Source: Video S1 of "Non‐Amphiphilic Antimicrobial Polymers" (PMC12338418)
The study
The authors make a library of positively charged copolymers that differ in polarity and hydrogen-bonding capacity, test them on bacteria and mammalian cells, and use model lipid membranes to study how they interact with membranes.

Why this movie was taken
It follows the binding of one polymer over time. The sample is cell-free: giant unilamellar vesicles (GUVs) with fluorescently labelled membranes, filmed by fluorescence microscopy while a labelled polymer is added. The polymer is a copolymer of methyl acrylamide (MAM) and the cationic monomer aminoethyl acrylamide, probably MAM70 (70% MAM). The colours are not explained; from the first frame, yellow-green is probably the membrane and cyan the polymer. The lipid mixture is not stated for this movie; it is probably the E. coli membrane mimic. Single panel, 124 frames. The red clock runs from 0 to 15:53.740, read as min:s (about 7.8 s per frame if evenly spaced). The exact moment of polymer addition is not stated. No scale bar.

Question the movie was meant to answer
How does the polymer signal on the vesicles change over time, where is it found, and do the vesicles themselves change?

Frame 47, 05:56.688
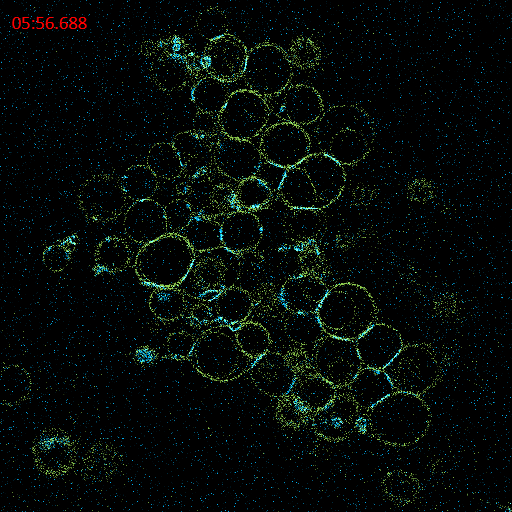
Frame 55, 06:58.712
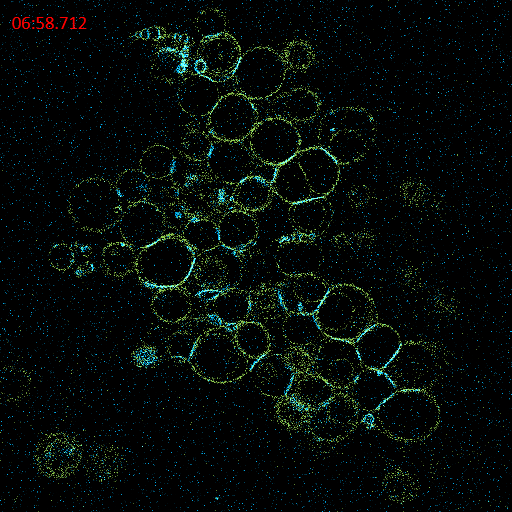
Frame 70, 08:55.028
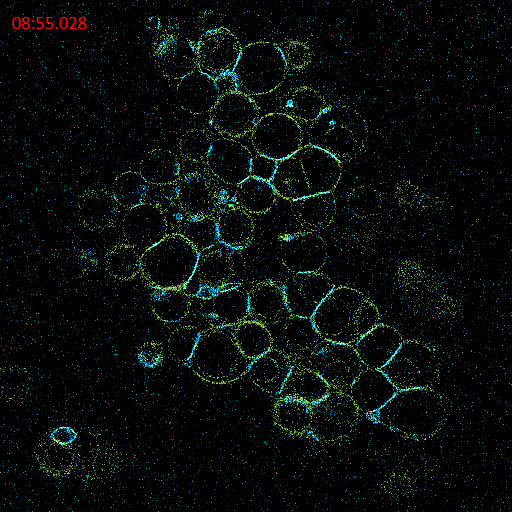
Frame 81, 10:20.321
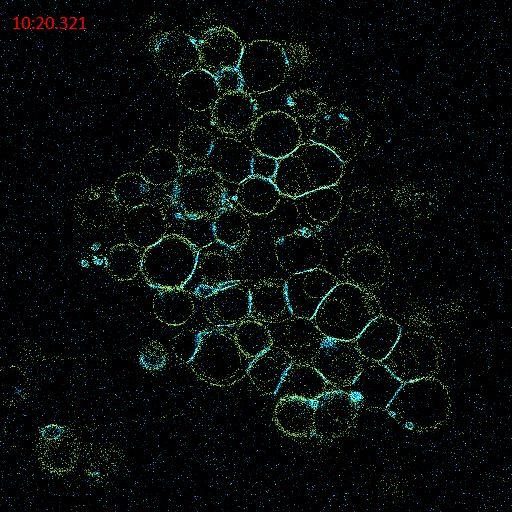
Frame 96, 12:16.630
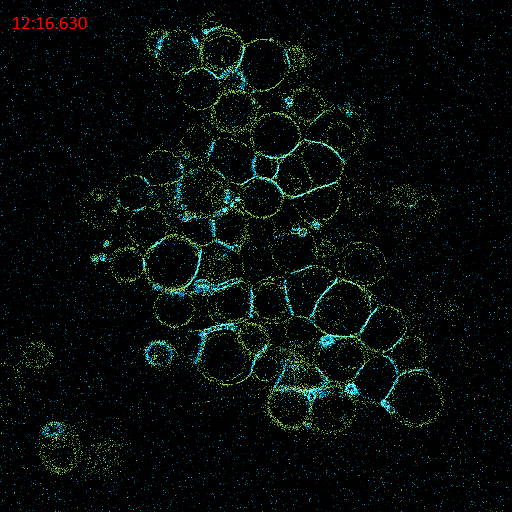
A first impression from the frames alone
Polymer concentrates where two bilayers meet, by more than doubled membrane would give. Seen: continuous polymer lines lie along shared borders, while many rims of the same vesicles that face open bath stay near background. Two stacked membranes should give only about twice a free rim's signal. Established: a multivalent chain bound to two charged surfaces generally escapes more slowly than one bound to a single surface. Inference: the second membrane probably sets retention, so the polymer acts as a contact-selective glue. The background describes binding and does not mention this. An antimicrobial polymer that prefers contacts might act differently on clustered and on isolated bacteria; that last step is a guess.

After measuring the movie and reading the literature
Antimicrobial polymer collects where two vesicles touch
In one film of crowded artificial membrane bubbles, a positively charged antimicrobial polymer builds up along the borders where bubbles press together, more than two membranes instead of one would give; why it does so was not tested, and the paper's still images show patches on apparently lone bubbles too.

What cannot be tested comes first. There is one movie, with no isolated-vesicle control, bleaching recovery, wash-off or pulled pair, so the cause of the pattern is open. The paper's stills also show MAM70 arcs on apparently lone vesicles, which a strict 'second membrane required' claim does not predict.

The observation itself is real. I separated the colours, found vesicles from lipid alone and classed rims as touching or free without looking at polymer. Before polymer arrives, no vesicle has a twofold contact excess over strictly free rim (0 of 4 and 0 of 5). In frames 120-124, contact exceeds twice the strictly free rim of the same vesicle in 13 of 13 vesicles, per lipid as well. With a looser free class the per-lipid counts are 17 of 23, and only 12 of 24 in frames 101-105. Mean per-lipid enrichment against loose rim is 2.85 at the end (bootstrap 2.1-4.1), but its limits fall below 2 earlier. An event count that ignores display saturation gives similar ratios; loss of faint signal at the black level remains uncorrected. So 'more than doubled membrane' holds for this field late in the movie; the factor is unknown.

Polymer appears as narrow spots from about frame 27 and widens in six of six tracked vesicles. Rims facing the bath stay nearly bare, so bath delivery alone does not set the map (inference). The simplest account is trapping of a mobile multivalent chain between two bilayers, with polymer-polymer attraction as likely help. Against it: a quarter of contact points stay low, one small ring is coated, and a test of whether neighbours preceded polymer was mixed, reversed in two of six vesicles.

The source paper says the polymer clusters 'in certain areas', cites this video and credits hydrogen bonding. AM50 stills show septa, and Scheme 1 draws chains between two bilayers. I found no statement that the areas are contacts, and no contact-versus-rim comparison. Its 'partial fusion' is less secure than adhesion, because lipid lines persist across contacts.

The nearest known result is a labelled lectin accumulating in vesicle interfaces that grow into junctions (PMC5792463). What remains new is a counted case for a non-amphiphilic antimicrobial polycation, and the question whether its clustering lies within one membrane or between two. Extension to bacteria is a guess.

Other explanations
1. Authors' lateral H-bond clustering on one membrane, patches then sticking to neighbours (about 0.33 as main cause). For: lone-vesicle arcs in Fig 4c and FRET rise for AM50 on liposomes; 26% of contact points staying low, though near-touching rims may be counted there. Against: bright strictly free points are rare, 0 of 162 to 17 of 192 per window; FRET on aggregating liposomes cannot separate within- from between-membrane clustering (inference). Lone arcs could be torn-off contacts after the 800 µl flush (inference).
2. Membrane doubling plus display floor/ceiling (about 0.08). For: loose per-lipid bootstrap limits fall below 2 in frames 36-105 and the floor is uncorrected. Against: strict and event-count ratios.
3. Focus, bleed-through, dye orientation (about 0.02). No pre-polymer excess; dye orientation untested.
4. Lipid domains (about 0.02): authors report homogeneous lipid fluorescence.
Side issue, fusion: authors infer it from reduced curvature. Lipid lines persist across contacts to the last frame, so adhesion or at most hemifusion is safer; content mixing untested.

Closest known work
Nearest: PMC5792463 (opened at passages). Multivalent lectin added to GUVs accumulates in interfaces, puncta grow into elongated junctions, GUVs become polygonal clusters; at low receptor level there is no significant binding outside contacts; isolated GUVs are evenly coated. Same pattern. Differs: specific tetravalent sugar binding, with FRAP and competition tests. What is left as new: the same distribution, counted per vesicle, for a synthetic non-amphiphilic antimicrobial polycation, whose paper describes 'certain areas' of the membrane.
PMC9966869 (opened at passages): cationic antimicrobial peptide aggregates and fuses anionic GUVs; passages read do not give peptide density at contacts versus free rims.
PMC7407159 (opened at passages): Mfn1 GUV adhesion with cooperative binding in the interface.
PMC12383913, PMC13108542 (search openings only): peptide-neutralised aggregation; Mg2+-mediated GUV adhesion.

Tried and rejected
Loose 'free' class: includes patch ends and unresolved neighbours; kept as the weaker result beside the strict class. Coated isolated ring as a clean counterexample: starts as a face-on polymer disc in lipid haze and shows two offset outlines at frame 80, so may be contact with a vesicle above or below; unresolved and excluded. Neighbour-lipid-before-polymer test: did not support the reading overall. Of six vesicles, A is clear (0.060 vs 0.014), B, C and E only slightly in the expected direction, D and F reversed; crowding and early tracking blur it. Bleed-through rejected by pre-polymer frames.

